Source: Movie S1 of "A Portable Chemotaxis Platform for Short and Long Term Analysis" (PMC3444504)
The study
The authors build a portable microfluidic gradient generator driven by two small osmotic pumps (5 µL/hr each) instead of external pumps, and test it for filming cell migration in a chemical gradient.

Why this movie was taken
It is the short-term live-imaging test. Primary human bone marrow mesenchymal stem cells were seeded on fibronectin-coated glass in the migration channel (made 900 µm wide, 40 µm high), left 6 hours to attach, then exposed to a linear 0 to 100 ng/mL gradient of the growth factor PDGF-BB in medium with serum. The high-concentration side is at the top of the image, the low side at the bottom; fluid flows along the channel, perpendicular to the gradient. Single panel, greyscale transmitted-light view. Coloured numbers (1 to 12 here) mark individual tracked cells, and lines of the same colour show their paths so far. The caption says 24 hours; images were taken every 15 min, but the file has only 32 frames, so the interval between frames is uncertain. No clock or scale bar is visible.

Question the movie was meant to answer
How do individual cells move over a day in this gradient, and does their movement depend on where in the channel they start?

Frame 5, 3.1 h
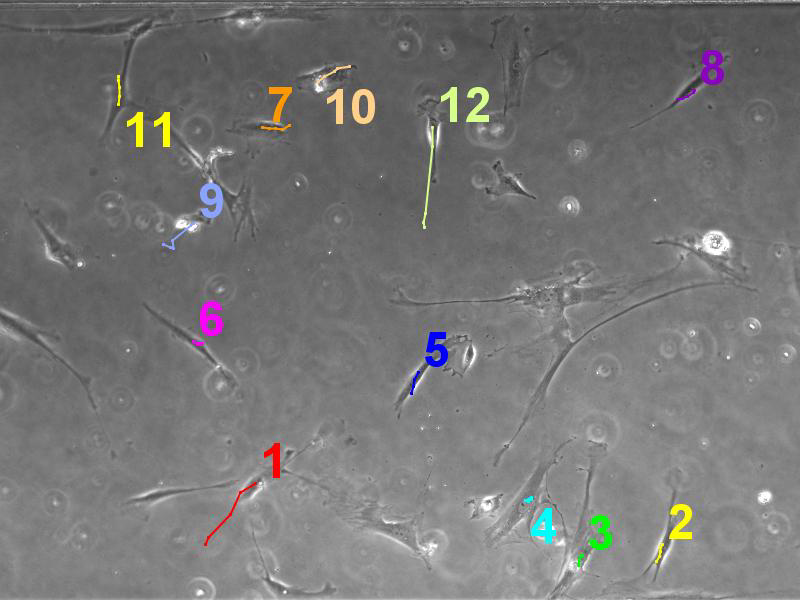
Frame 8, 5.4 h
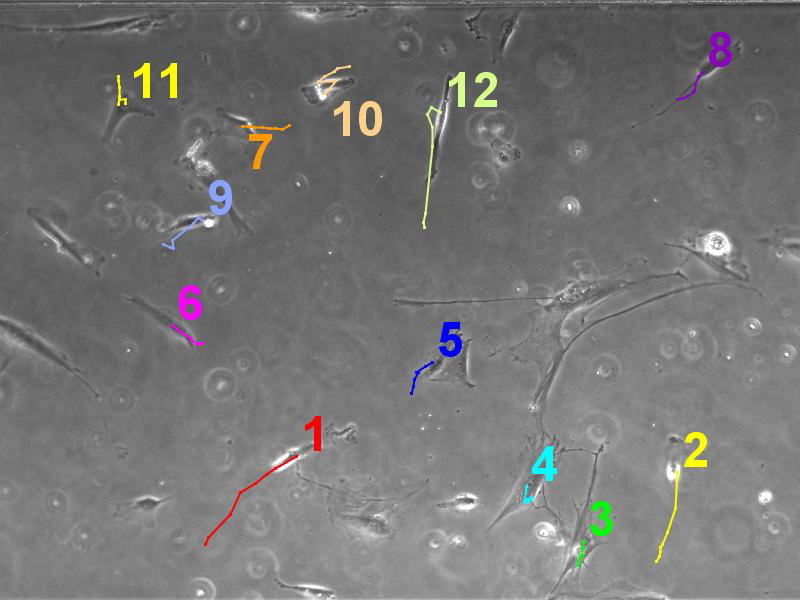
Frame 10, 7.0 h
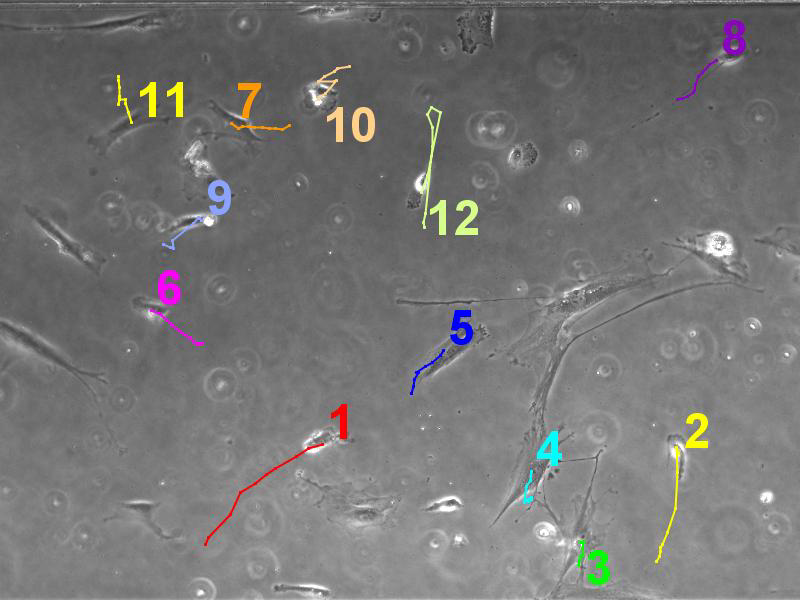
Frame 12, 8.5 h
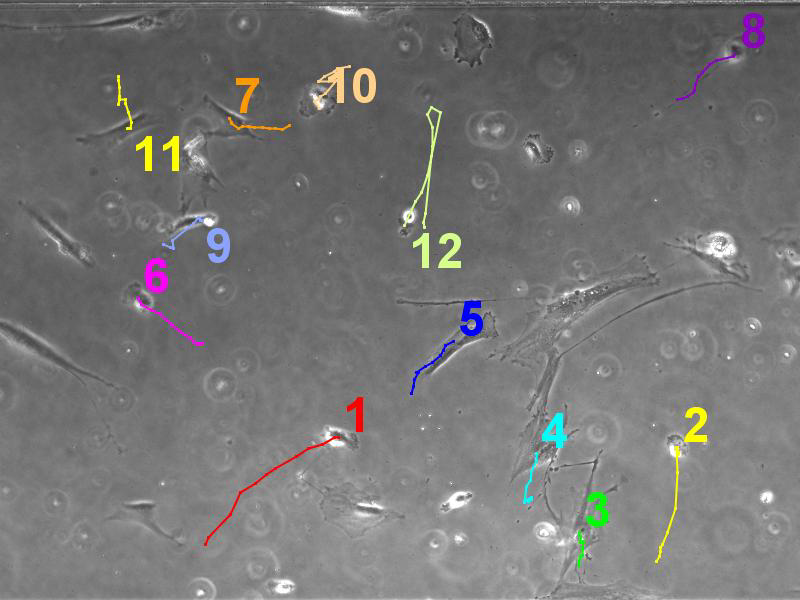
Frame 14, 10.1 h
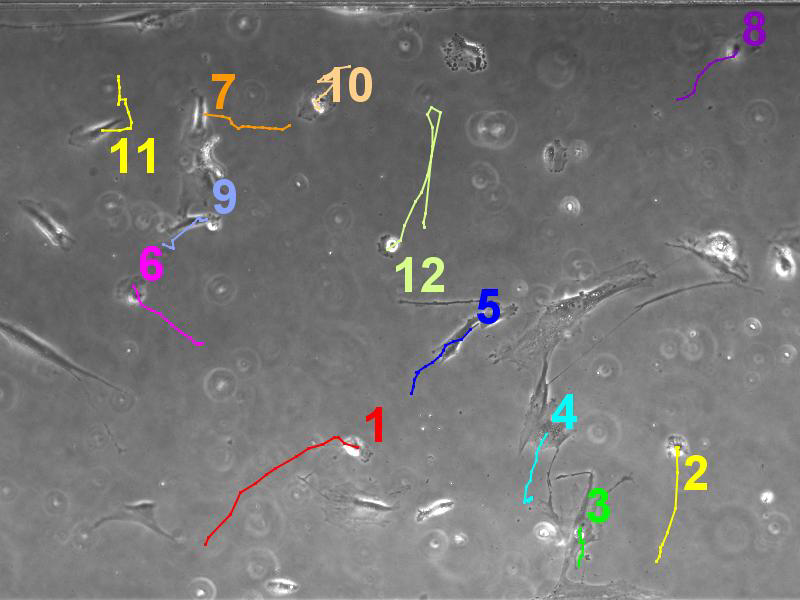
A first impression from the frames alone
Several high-side cells become ruffled nearly all round and hold position for many hours. Seen: an angular spread cell close to the high-PDGF wall becomes a ragged disc by about 8.5 h and remains close to the same place to the end; a smaller cell below it also becomes compact and ruffled with little travel; cell 10 ruffles around much of its edge with little net travel until 19.4 h. Low-side cell 3 and, early on, cell 4 keep long processes instead. Known: PDGF stimulates actin ruffling, and saturated receptors cannot report a gradient well. Inference: high PDGF may drive strong but undirected protrusion, so position could alter the mode of movement as well as its direction. The notes treat cell 10 alone and leave the disc-shaped cell unexplained.

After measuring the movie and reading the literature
One ragged disc cell, not a group effect
In the growth-factor-rich half of the channel one stem cell becomes a ragged disc that hovers in one area and a second partly resembles it, but the third cell named wanders widely, compact cells that stay put also occur in the other half, and the paper already plots these cells as moving at random.

The decisive tests, uniform-dose live imaging, receptor inhibition and single-cell viability, cannot be run on this material, and the comparison that could be run did not support a high-side effect.

One striking cell is real. Near the PDGF-rich wall an angular spread cell rounds up by about frame 12 and is a speckled, ragged disc from frame 14 onward. It first moves about 72 px, then hovers, ending about 34 px (~50 µm) from its frame-12 position (positions). Debris shifts of 0-3 px cannot explain this. Cell 10 partly resembles it, with a skirt round a bright body, although labels obscure it. The third named cell is compact and ruffled but wanders over about 255 px, often with a one-sided front. So 2 of the 3 named cells fit, one of them clearly.

The comparison between sides is weak. By eye at frame 19, 2 of 12 high-half cells and 0 of 10 low-half cells are ruffled all round (p about 0.48). Compact cells of any kind are 7 of 12 against 3 of 10 (p about 0.23), and 6 of 11 against 4 of 11 by starting side. That tally is unblinded. Nor is holding position special to the high side: between about frames 7 and 25 low-side cell 2 moves 25 px and a low-side compact cell 66 px, against 50 for the disc, 41 for cell 10 and 101 for the small cell. My automatic edge score could not separate shapes and is discarded. Timing is approximate, because frames 26 and 27 are discontinuous.

The source paper already tracks these cells: Fig 3A numbers the disc 23 and the small cell 24. It reports directed movement from 0-50 ng/mL and random movement from 50-100 ng/mL. A keyword search found no account of ruffling.

PDGF-driven whole-edge protrusion is known in fibroblasts, lasting minutes before being restricted, and a model predicts poor polarisation when receptor activation is high. High PDGF blurring orientation is therefore plausible but untested here. Against it, uniform 100 ng/mL leaves elongated cells at 72 h. Damage is not excluded, since the disc shrinks and brightens late and viability was measured only as population totals.

Verdict: one clear and one partial case, overstated as a group. The loss of direction is in the paper; the ruffled disc is an undescribed example of a familiar response; a ruffling mode set by position is unproven.

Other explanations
1. High PDGF weakens the orientation of protrusion, so some cells ruffle all round (the first reader's idea): about 30%. For: the paper's lower chemotactic index at 50-100 ng/mL; PDGF causes whole-periphery protrusion in fibroblasts; a model predicts feedback firing at front and back at high receptor activation. Against: the non-significant census, the low-side stationary cells and the one-sided small cell, and a check. 
2. Stress, phototoxicity, or dying or detaching cells: about 15%. For: late shrinking and brightening of the disc, and compaction over time on both sides. Against: the disc keeps changing outline; viable-cell totals do not clearly fall at 72 h, though these are population counts from other runs. 
3. Division-related rounding: below 5%; no division of the disc in sampled frames. 
4. Focus or drift artefact: below 5% as the cause of the disc, sharp in many frames with small debris shifts; the focus change after frame 26 does affect the small cell.

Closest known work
Nearest: PMC3444504 (source, opened): same cells, same tracks, same position-dependent directionality; it does not describe edge shape. 
PMC3237434 (opened, passages): PDGF 25 ng/mL makes human dermal fibroblasts protrude round the whole periphery at 5-10 min, restricted to corners by 30 min; paxillin loss gives whole-edge protrusion and less persistence. Differs: minutes, square islands, no gradient. 
PMC7164671 (opened, passages): model in which high receptor activation ignites feedback at front and back. Differs: simulation only. 
PMC3737202 (opened, passages): PDGF-induced peripheral and circular dorsal ruffles in fibroblasts; no gradient-position effect in the passages read. 
PMC4971648 and PMC4172730: search listings only, not opened. 
Left as new: only that one marrow stem cell, and partly a second, stayed ruffled round most of the edge for many frames.

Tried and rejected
Angular speckle coverage: near zero on empty background, but could not tell an elongated low cell from the disc; discarded. Local-texture segmentation: merged debris, wall and labels; areas not used. Phase-correlation drift: misled by moving cells and labels; replaced by debris matching. 'Unnumbered, untracked cells': rejected by Fig 3A. 'Small cell hardly travels': rejected. 'Holding position is special to the high side': not supported. Searches returned no study of position-dependent ruffling in these cells under PDGF.

